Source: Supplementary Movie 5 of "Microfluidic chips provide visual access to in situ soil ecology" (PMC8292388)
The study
The authors bury transparent silicone (PDMS) and glass chips in soil, or incubate them with soil in the laboratory, and film the natural fungi, bacteria, protists and minerals that enter the artificial pore space.

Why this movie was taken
It is one of the example recordings of fungal hyphae together with other soil organisms. The chip was initially filled with malt medium and apparently buried for about two months in a deciduous grove in Lund, Sweden (experiment 1; the number is cut off in the caption). Species are not identified and nothing is stained. Right: bright-field video, described as real time; the pore space is about 7 µm high and the large round structures are chip pillars. Left: a colour key drawing of the scene: chip grey, soil brown, air pale yellow-green, water blue, hyphae orange, bacteria dark red. The framing differs between the first and last frames. Scale bar 20 µm; no clock is printed and the frame interval is not stated.

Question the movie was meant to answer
Where are bacteria, and how do they behave, in a pore space containing air, water and a hypha?

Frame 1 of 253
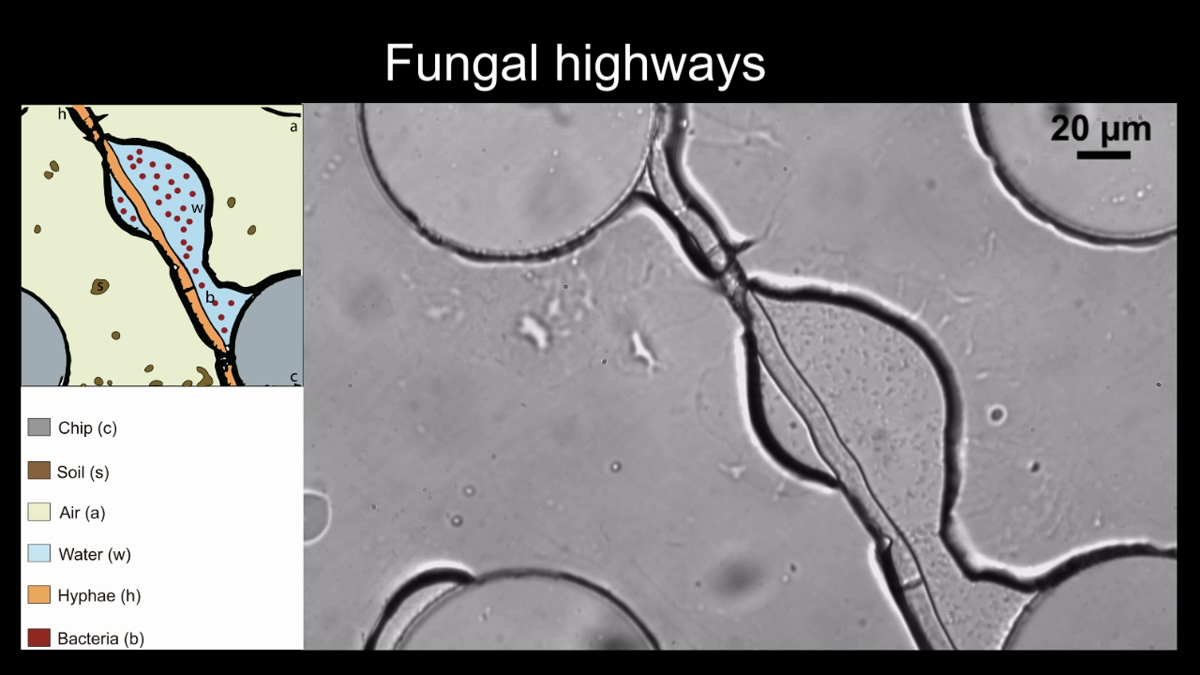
A fungal hypha is holding a small body of water in an otherwise air-filled pore, and that water is where the bacteria are. The hypha spans the gap between chip pillars. Its wettable wall, together with the pillars and the narrow 7 µm space, probably anchors the liquid by capillarity: water swells into a lens around the hypha, reaches the lower pillar and narrows to a tight sleeve above. The thick dark outlines are the curved air-water menisci, which refract light strongly.

Cross-walls divide the hypha above the upper neck and again beside the lower part of the water, so it is septate, as in many ascomycetes and basidiomycetes. It is about 9 µm wide, more than the pore is high, so it is probably pressed against floor and ceiling and may partly separate the two sides of the lens.

Small dark specks, marked as bacteria in the key, crowd the larger pocket and continue toward the lower pillar; the smaller pocket holds fewer, beside one larger speck. Most look dispersed rather than packed along the hypha. In other systems, bacteria swim along liquid films on hyphae and so cross air gaps, the "fungal highway" (PMC13637486). The movie can test whether these cells swim, attach or merely jiggle by Brownian motion, and whether any pass the narrow neck. One frame cannot show which.

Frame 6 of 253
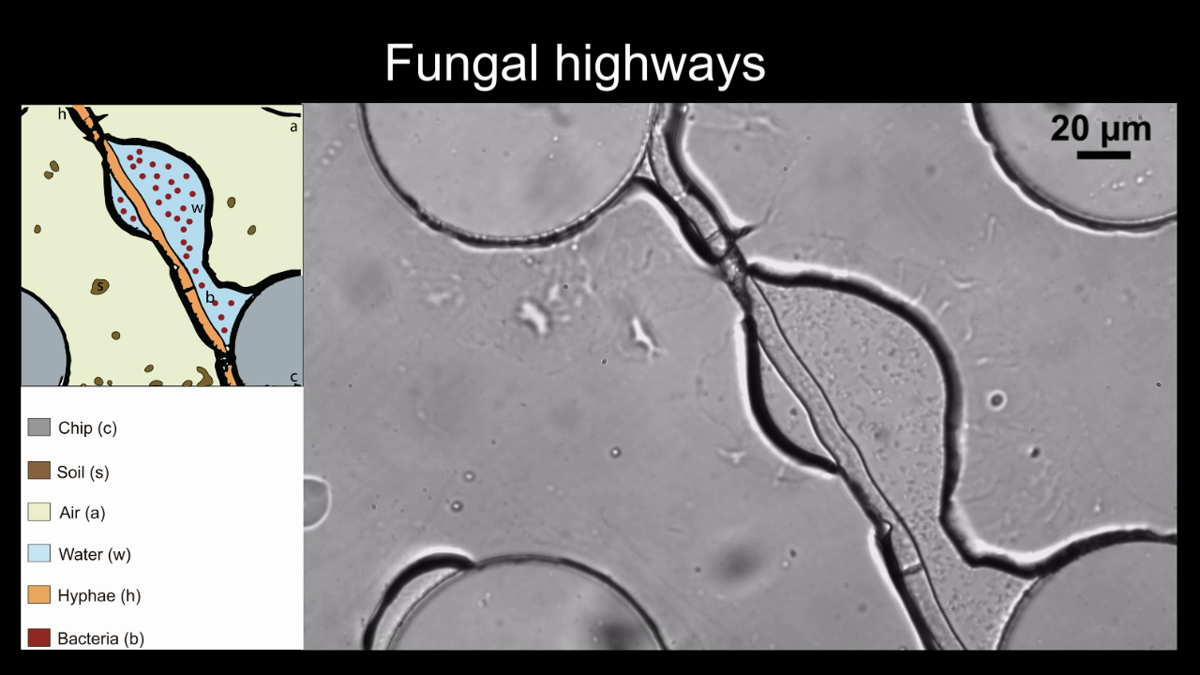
The bacteria are suspended as separate cells in the hypha-held water, and their arrangement is already changing while the hypha and menisci hold still. The whole scene shifts by about 6 µm, but the septa, hyphal walls and air-water edges shift together, so the hypha shows no growth and the lens no flow-driven reshaping. Against that fixed frame, the pattern of specks in the large pocket does not carry over, so many cells are probably free rather than glued to the hypha or the chip.

Many cells now resolve as short rods, mostly about 1–2 µm long, lying in varied directions. Sharper focus partly explains why more are visible, so this is not evidence of growth. They remain common in the narrow strip between hypha and meniscus leading to the lower pillar, so the strip is wet and open to them. The smaller pocket is inhabited too: a few small rods change places there around one larger, rounder speck, which itself shifts by only about half a micrometre.

The cells cannot be followed individually here, so swimming and Brownian jiggling both remain possible.

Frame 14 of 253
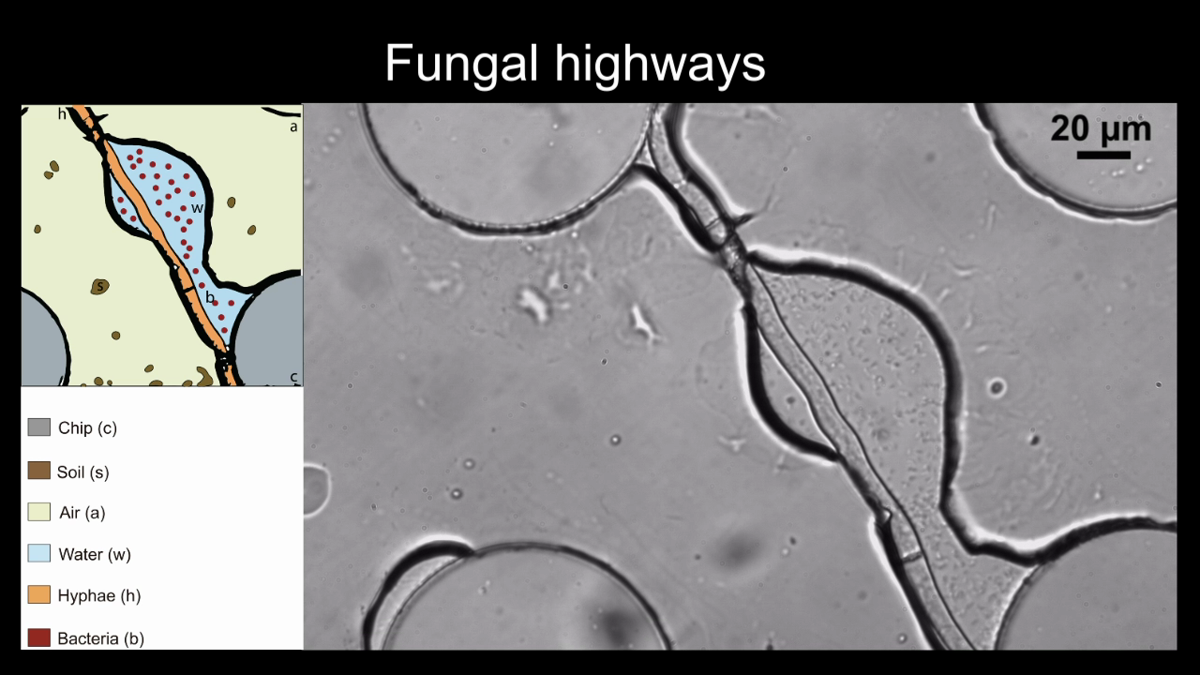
The bacteria keep redistributing inside the water while the hypha holds the lens in the same shape. Each new image shows the rods in the large pocket in a largely new pattern, whereas the septum and the particles on the dry side keep their relative places, so stage drift cannot explain the change. No bulk flow is apparent either.

The recording renews its image only every three or four frames, so successive views are probably about a tenth of a second apart. Over that time Brownian motion should move a 1 µm cell only about half a micrometre, too little to erase the pattern, so the reshuffling leans toward swimming. Single tracks cannot be followed, because the cells move about as far as their spacing, and rods moving in and out of focus also alter the pattern. The larger speck in the smaller pocket drifts by about 1 µm, so it is suspended rather than fixed.

Rods reach the inner edge of the meniscus, but no persistent dense band forms there. Oxygen is probably plentiful: the water is thin, borders air, and PDMS is gas-permeable. The narrow strip toward the lower pillar stays populated, but I see no cell pass the upper neck or leave the water.

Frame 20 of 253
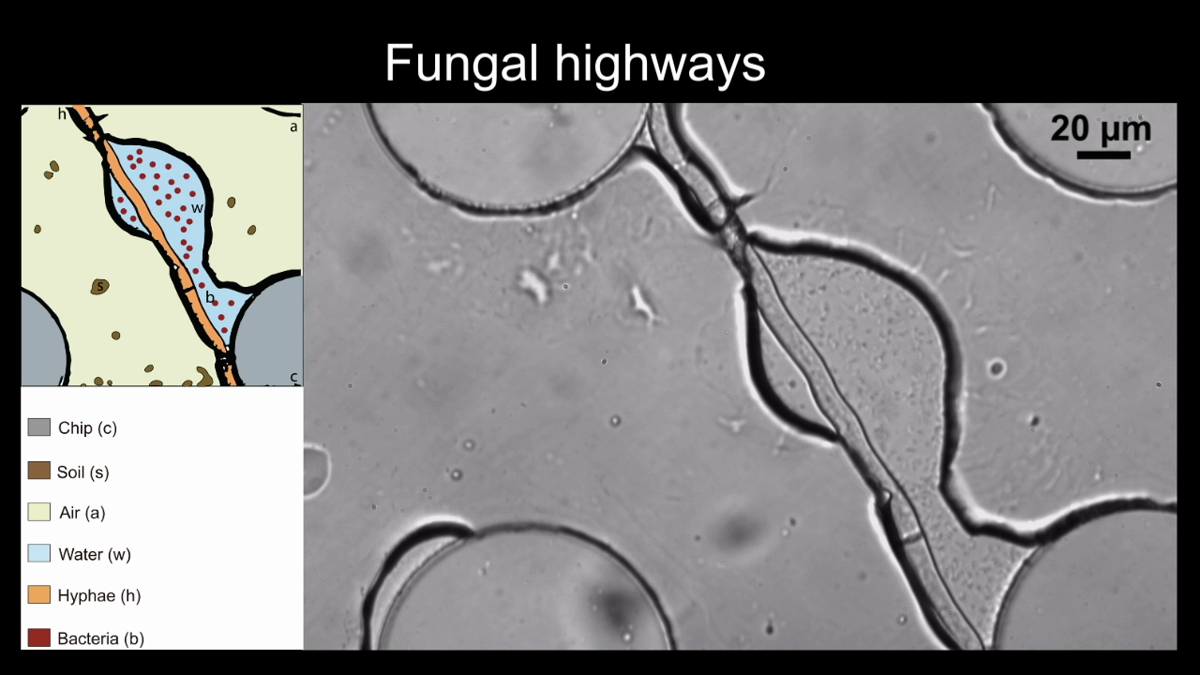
The bacteria keep mixing within the water without building up anywhere, so individual positions turn over while the population's layout stays much the same. In the large pocket the rods again form a new pattern, yet they remain spread from the hyphal wall to the meniscus and down through the strip to the lower pillar. The hypha, its septum and the menisci shift together with the pillars, so the lens has neither drained nor spread.

This absence of net accumulation suggests no strong attraction to the hypha or the air edge over so short a time, though a slow chemotactic bias could be hidden. The larger speck in the smaller pocket offers a yardstick for passive motion. It has wandered by another micrometre or so, about what Brownian motion should give a 2 µm particle in water if the playback is real time. The rods beside it and in the large pocket rearrange much faster than that, which favours swimming over jiggling. No passage through the upper neck is visible.

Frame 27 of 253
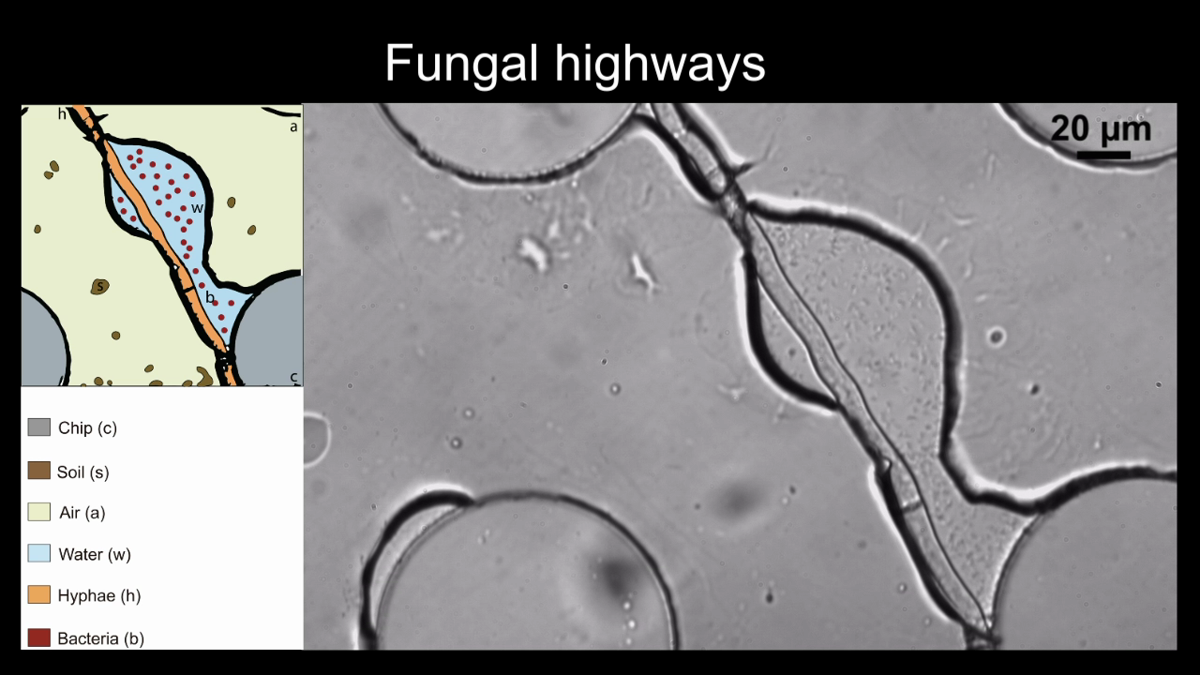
The bacteria are still reshuffling inside an unchanged body of water, and the view now takes in its lower end. There, hypha and pillar converge and the water tapers to a dark pinch much like the upper neck. The populated water is therefore a pocket that narrows at both ends where the hypha leaves it. Rods fill the wedge between hypha and pillar most of the way toward this pinch, but none is visibly passing through. Any onward route would probably be a thin film along the hypha, too thin or too strongly shadowed by the meniscus to reveal single cells here.

In the large pocket the rods again change pattern while the septum and the dry-side particles keep their relative places. In the smaller pocket, small rods also change places around the larger speck, which barely shifts this time. Rods that lose their pattern while a suspended particle stays nearly in place are moving more than Brownian jostling should produce. No cluster forms at the wall or air edge, so the cells look free, mixing and probably swimming.

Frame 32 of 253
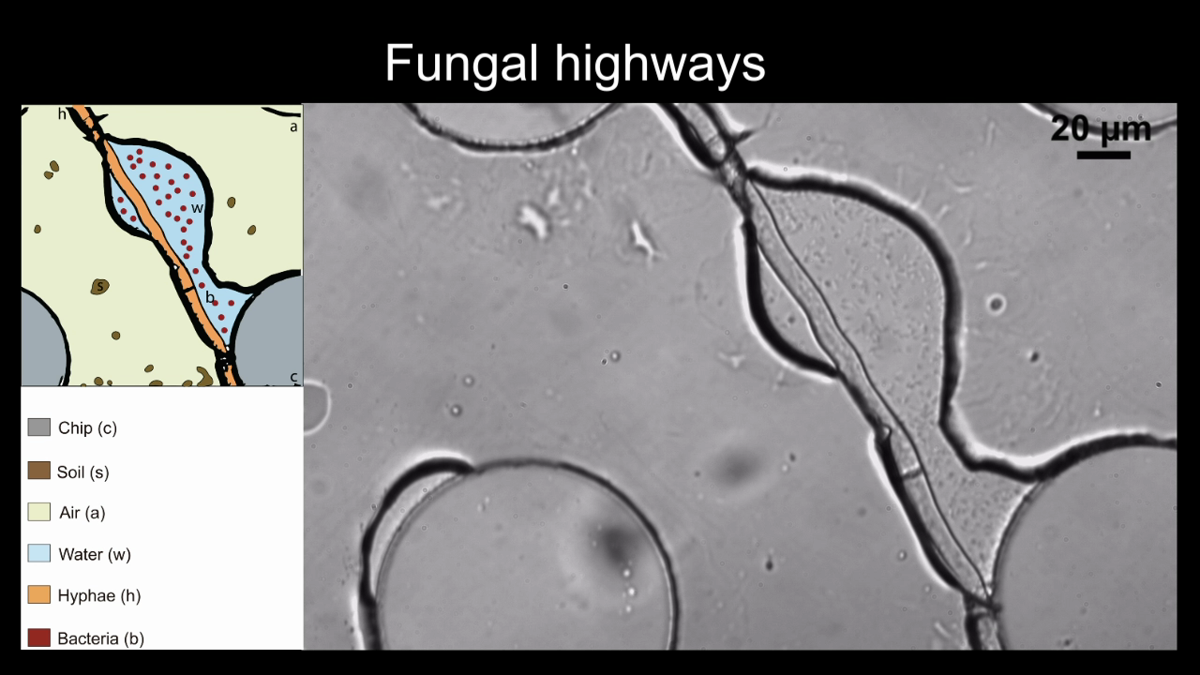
The bacteria keep swapping places inside a water pocket that is itself at rest, and nothing new has happened to the hypha or the liquid. Relative to the septum and the dry-side particles, the rods in the large pocket form a different pattern from one image to the next, yet they stay spread between hyphal wall and meniscus and down into the wedge by the pillar. The larger speck in the smaller pocket hardly moves, while the small rods around it do.

The view has slid a little further along the hypha, showing that it continues past the lower pinch as a narrow strand with thick dark edges, like its stretch above the upper neck. Those edges could be a thin water sleeve or simply the hyphal wall refracting against air. Fine specks fill the visible piece of this strand. They could be bacteria in a sleeve or the hypha's own contents, and too little of it is in view to say which. I see no cell crossing the pinch itself.

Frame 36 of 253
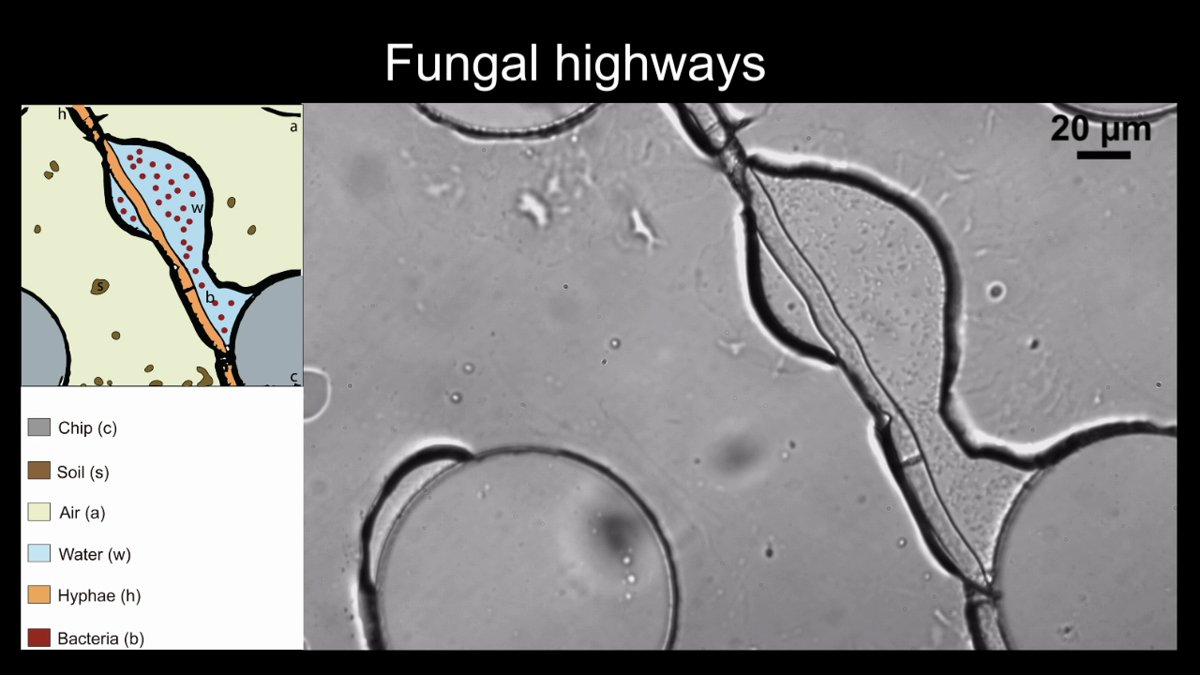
The bacteria are still mixing freely, and they do so on both sides of the hypha. In the large pocket the rods form a new pattern from the upper neck to the wedge by the pillar, while the septum and the dry-side particles keep their relative places. Rods look sharper in the upper part of the pocket, which probably reflects focus rather than arrivals.

The smaller pocket holds a few small, moving rods as well as its larger speck, at roughly half the density of the large pocket. The hypha, wider than the pore is high, may still be a barrier: other work has seen hyphal structures hold different bacterial densities apart within continuous water (PMC13637486). The imbalance is modest, though, and could equally come from fewer initial colonists, from fewer cells showing in a narrow space, or from a partial seal. I see no rod cross the hypha, and none visibly leaves through either neck.

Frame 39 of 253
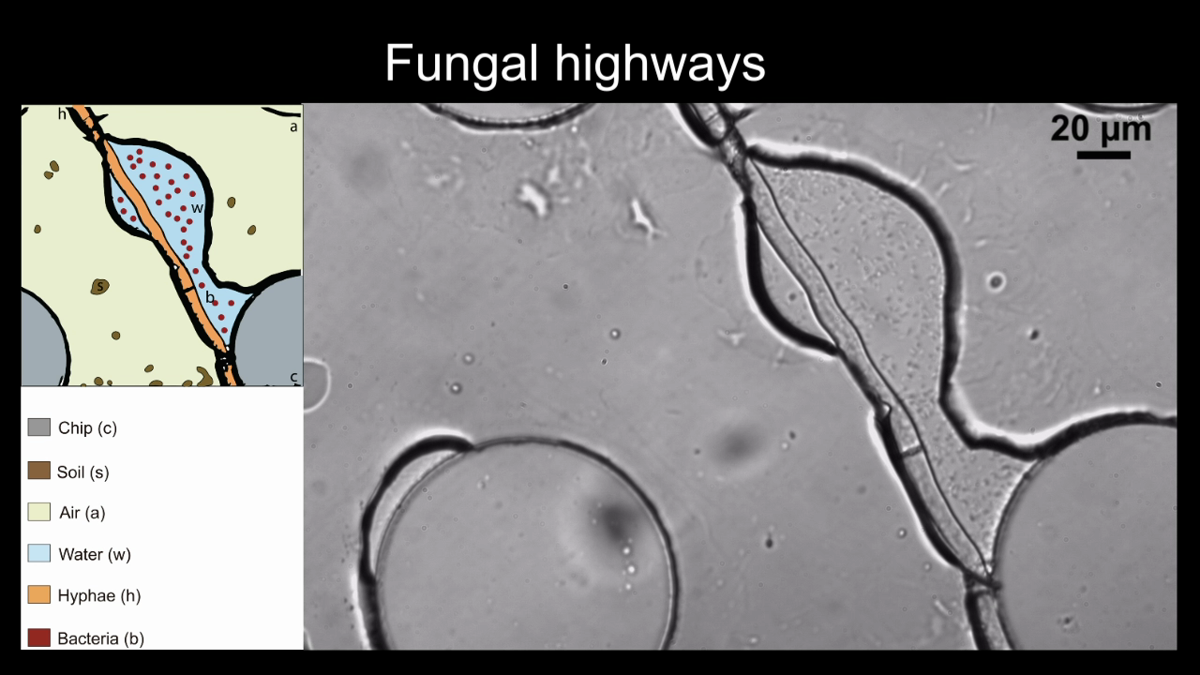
The bacteria are still exchanging places within a stable pocket, but they are not spread quite evenly. Specks stay more crowded at the waist, where the large pocket narrows between hypha and meniscus toward the pillar, than in the middle of the pocket. I see no growth of this patch over these three frames, so it is a standing difference rather than an arrival.

Cells may slow down, collide or briefly attach where the passage is tight; a local focus difference could also make more of them visible there. Elsewhere in the pocket, the rods again form a new pattern around an unchanged septum and fixed dry-side particles, so most cells remain free, and their fast turnover again favours swimming. In the smaller pocket the larger speck shifts by about half a micrometre while small rods change places around it, so water on both sides of the hypha holds free bacteria.

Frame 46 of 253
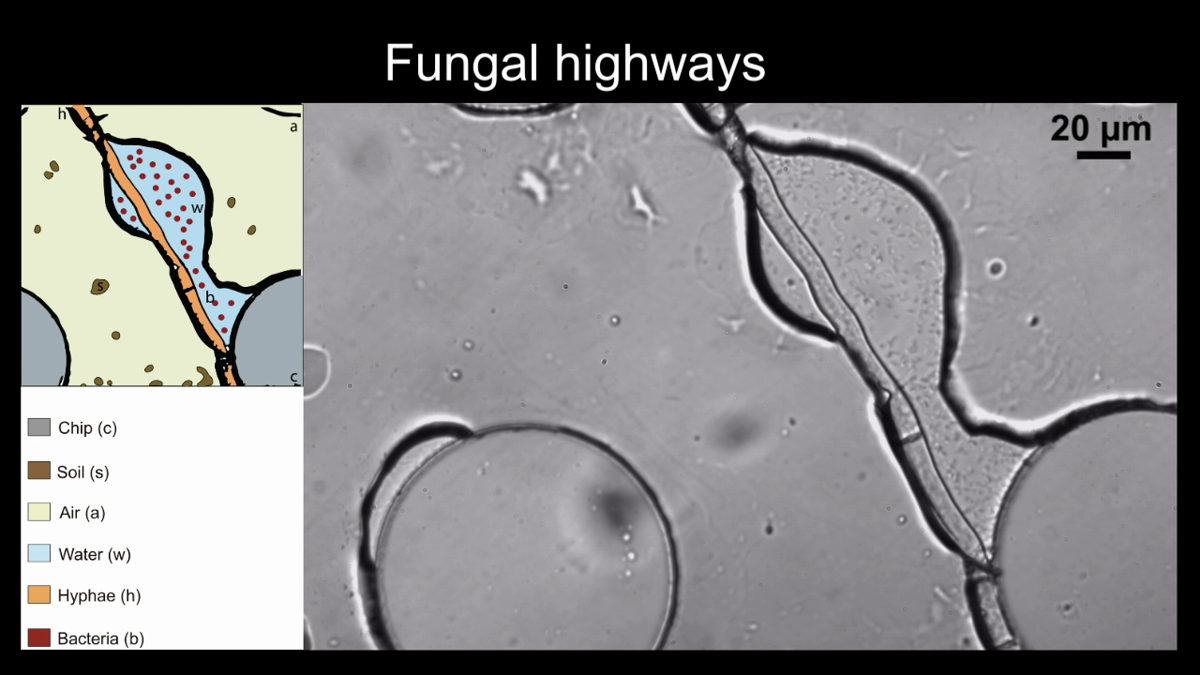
The bacteria keep turning over within the same water pocket, and the crowding at its waist now looks like a loose, shifting patch rather than a fixed cluster. Rods were still dense there midway through the interval, but by the end they are harder to tell from those spreading into the wedge by the pillar. That weakens my idea of cells sticking at the waist; brief crowding or focus would explain it as well. Elsewhere the rods form new patterns while the septum keeps its place. Past the lower pinch, the specks within the hyphal strand also change from image to image, although the strand's walls do not. They could be bacteria in water on or in the hypha, or jostling granules inside it.

The neighbouring pillar offers a useful comparison: a thin crescent, probably water held by capillarity, clings to it across the air gap, touches no visible hypha and shows no moving rods. This would fit air isolating wet patches that lack a hyphal link, although one small crescent proves little. No bacterium visibly crosses either neck, so the "highway" itself remains undemonstrated here.

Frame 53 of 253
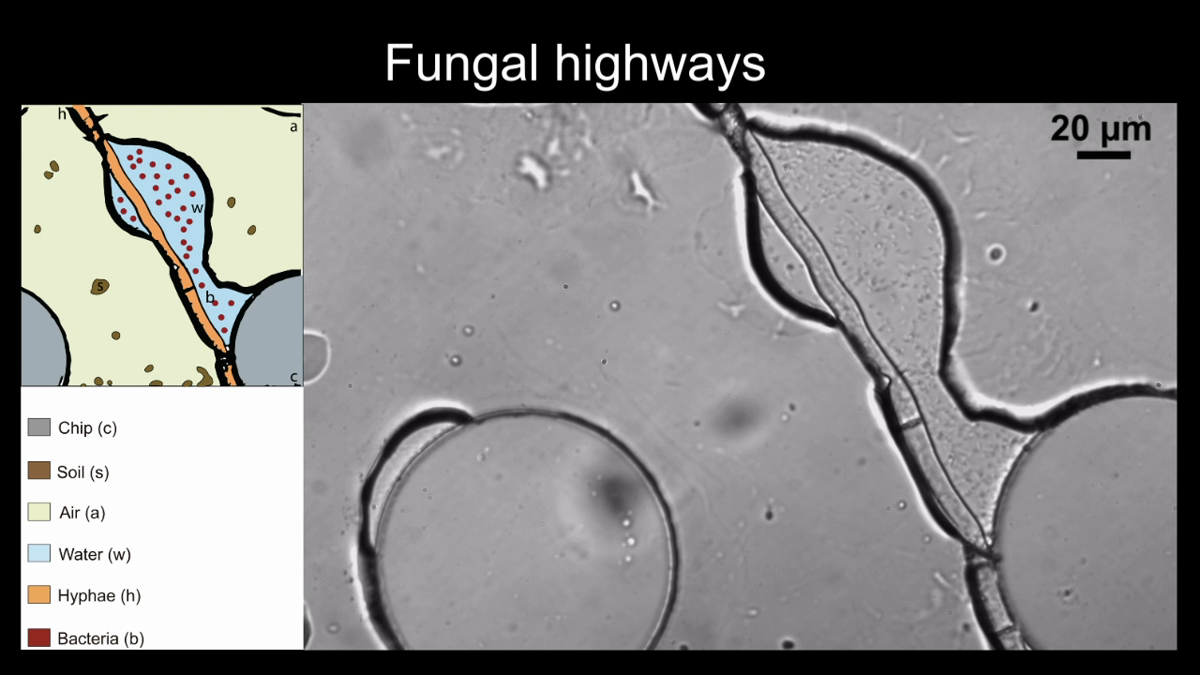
The bacteria keep turning over in an unchanged water pocket, but two places now look more persistently occupied than the open middle. Specks are still crowded at the waist beside the hypha throughout this interval, so I was too quick to call that patch fleeting. Cells there may be slowed or briefly held where the passage narrows, though I cannot tell whether the same cells remain.

A sparse row of specks also lines the inner edge of the large pocket's meniscus above the waist. In other systems, capillary forces can pin bacteria at an air-water surface, so some cells here may be trapped at that edge. Optical fringing could mimic part of the row, and it is not a dense, oxygen-seeking band.

Elsewhere, rods form new patterns around the fixed septum, in the smaller pocket as well as the large one, and no cell visibly passes either neck. A cross-wall below the lower pinch shows that the hypha's compartments continue beyond the water pocket. Specks in the compartment between pinch and cross-wall keep changing too, so something mobile lies beyond the pinch.

